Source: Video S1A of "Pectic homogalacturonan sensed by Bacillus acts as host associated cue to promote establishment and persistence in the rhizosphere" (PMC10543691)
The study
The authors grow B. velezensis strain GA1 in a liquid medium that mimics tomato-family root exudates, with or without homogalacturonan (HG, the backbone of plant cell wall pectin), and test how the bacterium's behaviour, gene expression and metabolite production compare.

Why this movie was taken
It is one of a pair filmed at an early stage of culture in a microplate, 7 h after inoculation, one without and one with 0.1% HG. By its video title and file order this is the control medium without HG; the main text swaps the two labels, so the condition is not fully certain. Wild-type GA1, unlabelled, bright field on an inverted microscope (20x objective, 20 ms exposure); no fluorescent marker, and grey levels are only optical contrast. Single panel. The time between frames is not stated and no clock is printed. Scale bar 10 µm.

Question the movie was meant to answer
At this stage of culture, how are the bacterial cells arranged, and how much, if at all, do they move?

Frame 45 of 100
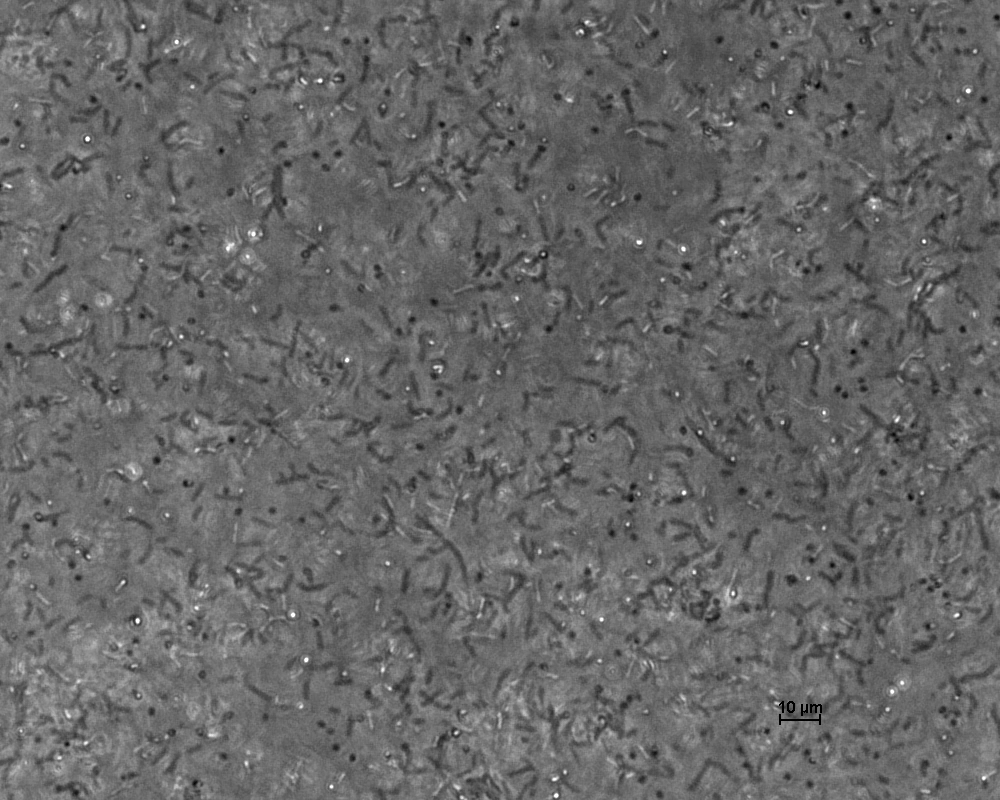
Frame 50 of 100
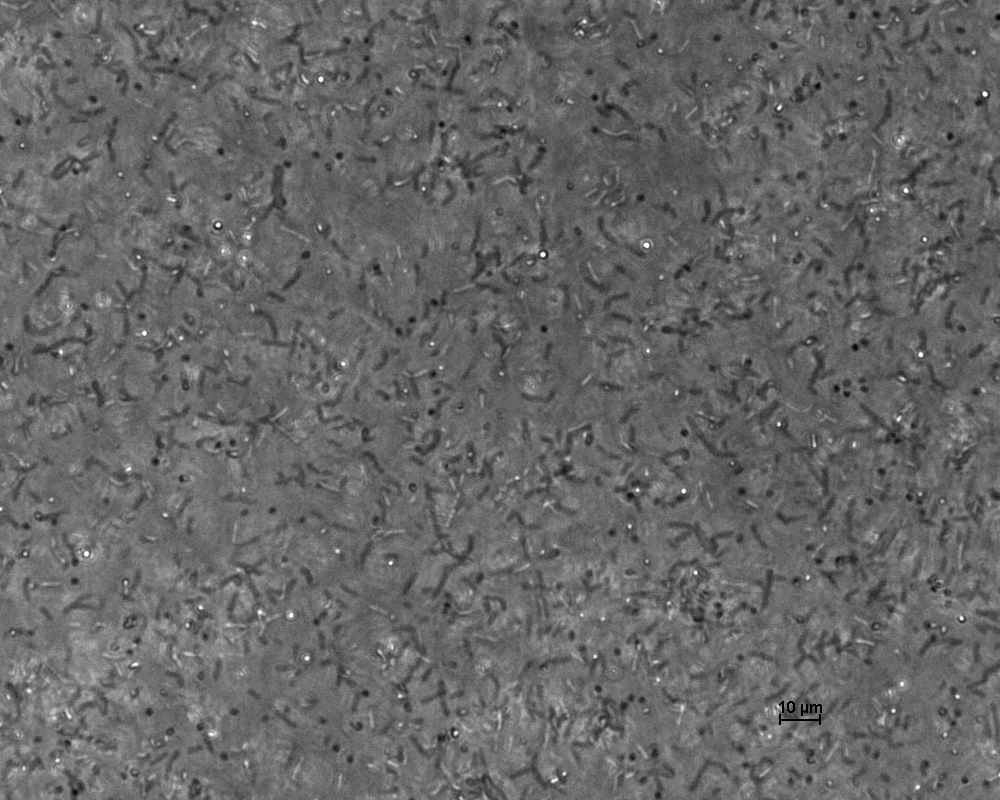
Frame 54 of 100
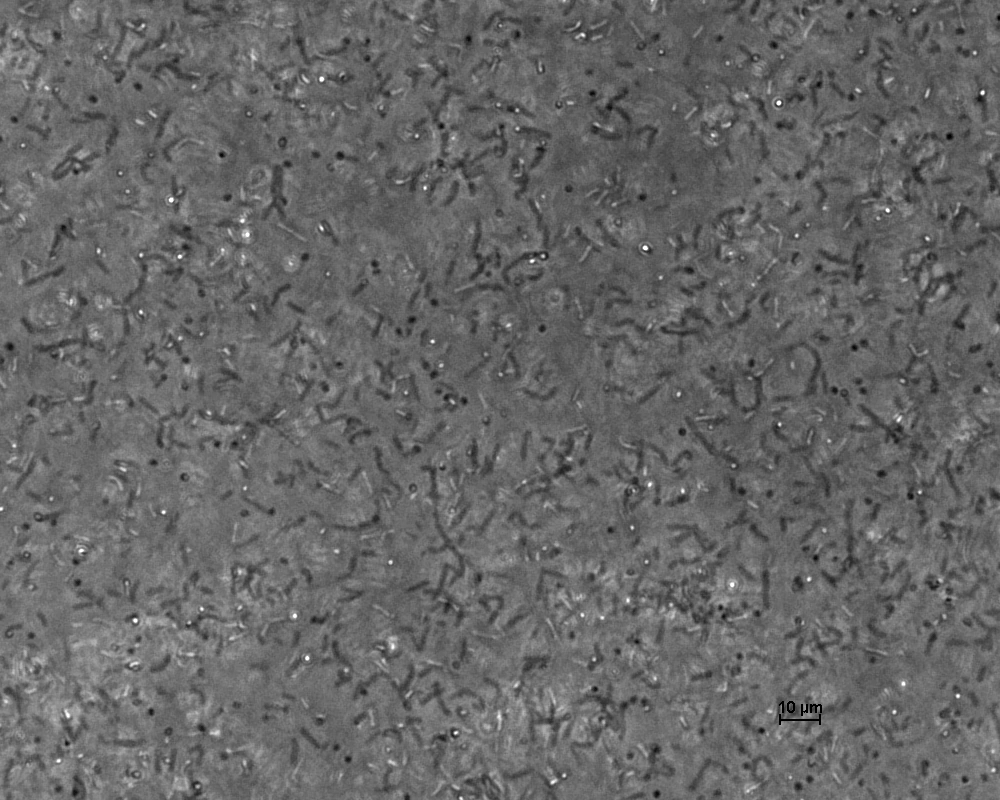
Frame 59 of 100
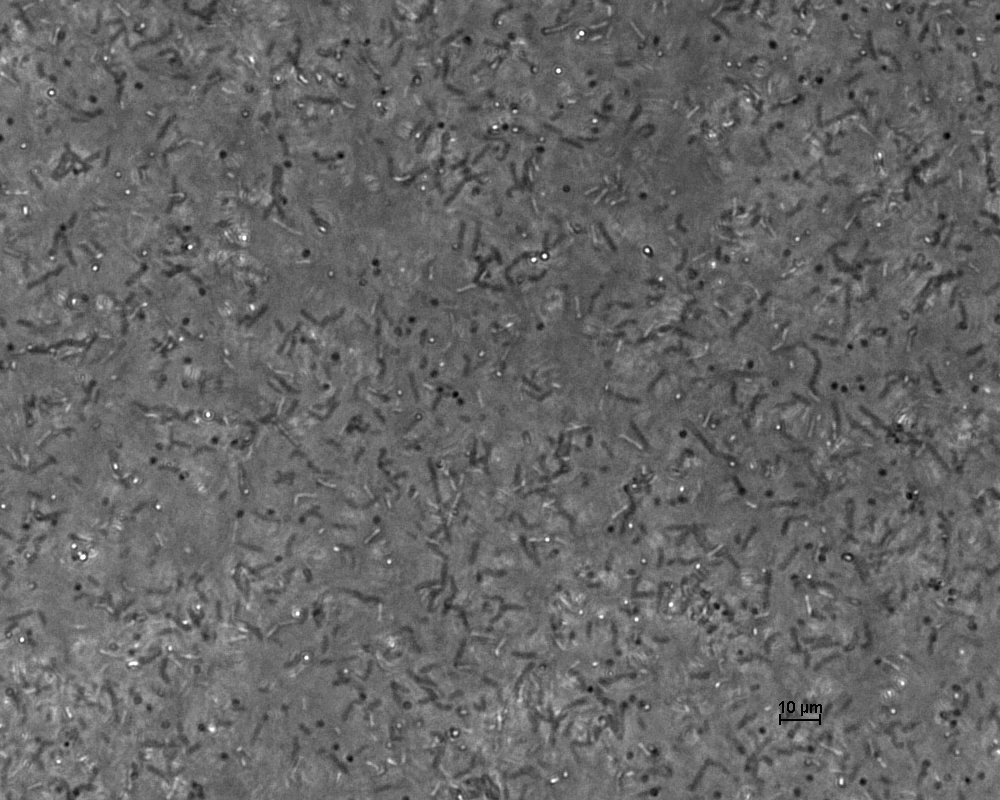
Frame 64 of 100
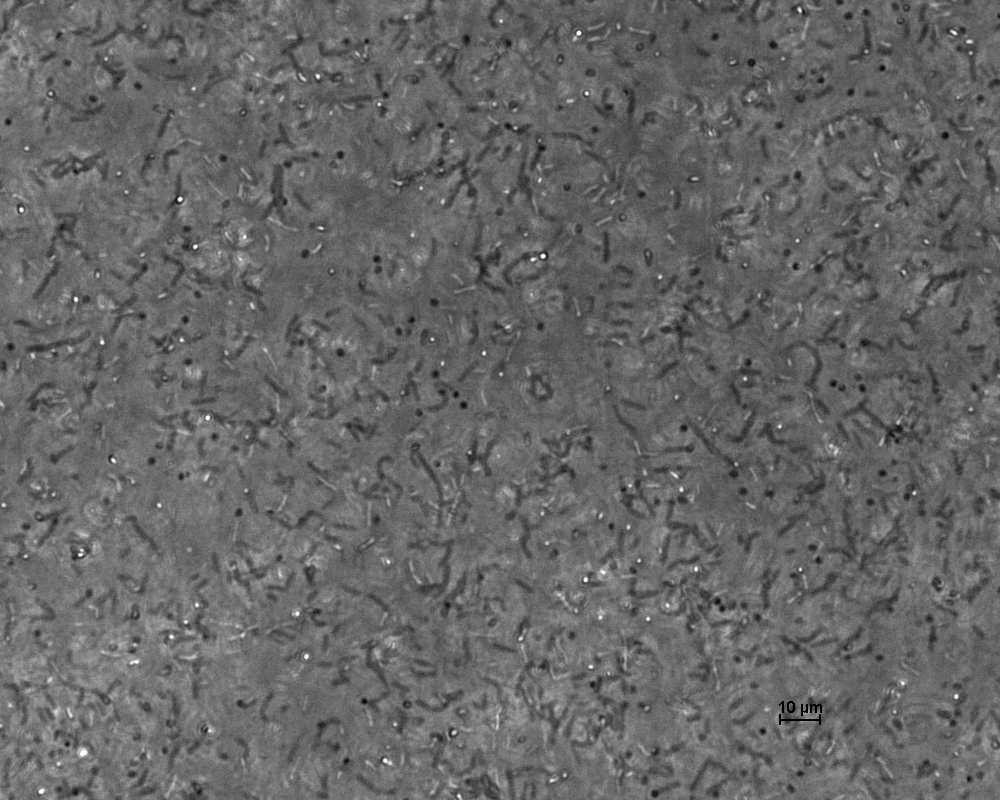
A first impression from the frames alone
A 25 µm chain travels about as fast, at its best, as single rods. Seen: the chain gains about 10 µm in frames 64-69, close to 2 µm per frame, which matches the best runs of rods about 6-7 µm long. Known physics: drag grows with length, so one flagellated cell pushing several passive cells should be clearly slower. Inference: several cells along the chain probably carry working flagella and push the same way, so unseparated cells may act as one swimmer. This would mean motility and cell separation are uncoupled in part of the population, against a simple split into motile singles and sessile chains. Few chains were followed, so equal speed is only suggested.

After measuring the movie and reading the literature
Long bacterial chain glides, but slower than claimed
The one 22-micrometre thread of bacteria that could be followed by hand travels end-on for about 32 micrometres, but at its best it reaches only about two thirds of the speed of the fastest short rods, which does not show that many cells in it are pushing.

The tests this claim needs could not be run: speed against length for many chains, a flagellar stain, a septum stain and a clock. What follows rests on one chain, traced by hand, 1 of 1. The automatic patch test on that chain failed: 45 of 48 shifts were at most 0.6 µm per frame, probably because a uniform body sliding along itself barely changes its patch.

Seen: a long, bendable chain left of centre travels. Over frames 42-77 both ends advance together, end-to-end length stays near 22 µm, and the midpoint shifts 32 µm in 34 frames. The stage does not drift. Most neighbouring spots look fixed by eye, although a template check was clean for only 2 of 5. Self-propulsion is the best reading; flagellar drive is inferred.

The claimed speed is too high. The sustained rate is 0.94-0.98 µm per frame. In frames 64-69 the leading tip moves about 1.6 but the trailing end 1.2-1.3, and the tip is hidden by a dark spot until frame 65. The best five-frame rate of both ends is 1.36. The best rods do reach 2.0-2.3, including the lower-left rod, and mobile rods (191 of 1,979 matched instances) have medians of 1.2-1.4. The chain is an ordinary mover, at about two thirds of the best rods, or 0.8 if only the masked tip is used.

The inference of many pushing cells does not follow. One bundle of fixed thrust should give 0.60-0.69 of the speed of a 6.5-9.5 µm rod, or 0.49 against a 3 µm rod (flagellar drag assumed). The measured 0.59-0.8 overlaps this. Many pushers remain possible, not shown.

Other chains cannot be counted: only 3 of 142 long-object matches moved, but the method misses the known chain. In the partner movie directed rods are far rarer, about 2 of 282 tracks against 39 of 313, which fits the legend labels with this movie as control; chain motion there is not testable.

The source paper, in the passages and Figure 3 that I read, says chains have reduced motility and gives no tracks. The nearest opened paper shows septate Enterobacter holding about 30 µm/s up to 100 µm over 359 cells; elongated E. coli slows as one bundle predicts. B. subtilis chains are described as sessile. What is left as new is one moving chain in B. velezensis.

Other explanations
1. Several cells along the chain each push (first reader): not excluded, not required; about 50%. The tests it needs (flagellar stain, septum stain, many chains with time stamps) cannot be run here.
2. Passive advection by flow: about 7%. No stage drift and most neighbours look fixed by eye, but the template check was clean for only 2 of 5 spots.
3. Pushing by collisions with other swimmers: about 10%. A 34-frame one-way run argues against it; sideways sweeps and bends in frames 45-54 may come from it.
4. Joining different objects by eye: about 5% for frames 55-62 and 66-77; higher across the crossings at 50-54 and the masked tip at 62-65; about 25% after frame 84.
5. The claimed equality comes partly from a tip jump: supported, since the leading tip is masked in 62-65 and the trailing end moves only 1.2-1.3 µm/frame.

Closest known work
PMC9241836 (passages opened), the nearest: elongated, septate Enterobacter SM1_HS2B; 359 tracked swimmers; mean linear speed constant at about 30 µm/s up to about 100 µm. Same: long unseparated cells swimming about as fast as short ones. Differs: Enterobacter, LB, time-calibrated, many cells. What is left as new: one moving chain in B. velezensis in root-exudate medium.
PMC5435708 (opened): cephalexin-elongated E. coli; speed falls from about 16 µm/s to about 7 µm/s above 20 µm, fitted by one-bundle or constant-power models; cites earlier filament swimming (Maki 2000, Jaimes-Lizcano 2014). Differs: drug-induced, E. coli.
PMC13277317 (passages opened): B. subtilis sessile chains versus motile singles, the rule the finding would challenge; no swimming chains in the passages read.
PMC11708025 (abstract opening only): motility of filamentous versus comma-shaped V. cholerae.
PMC7784679 (abstract opening only): flagella-independent filamentous surface migration in Bacillus mobilis.

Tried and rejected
Automatic speed against length: long chains cross other cells and are lost; no summarised track above 18 µm, and patch matching fails its positive control on the known chain (45 of 48 shifts at most 0.6 µm/frame), so neither presence nor absence of other moving chains is claimed. Its one mobile hit above 20 µm (1 of 64, frame 82 near 359,221) was viewed and no moving chain was seen there. Three-time overlays were too crowded to read. The scan for fast movers had an empty null and stopped before the second movie. Dot diffusion as a clock was broad (D 0.0002-0.15 µm²/frame), mixing stuck and active objects, so no frame interval is claimed. Speed against length for chains, the test the claim most needs, could not be run.

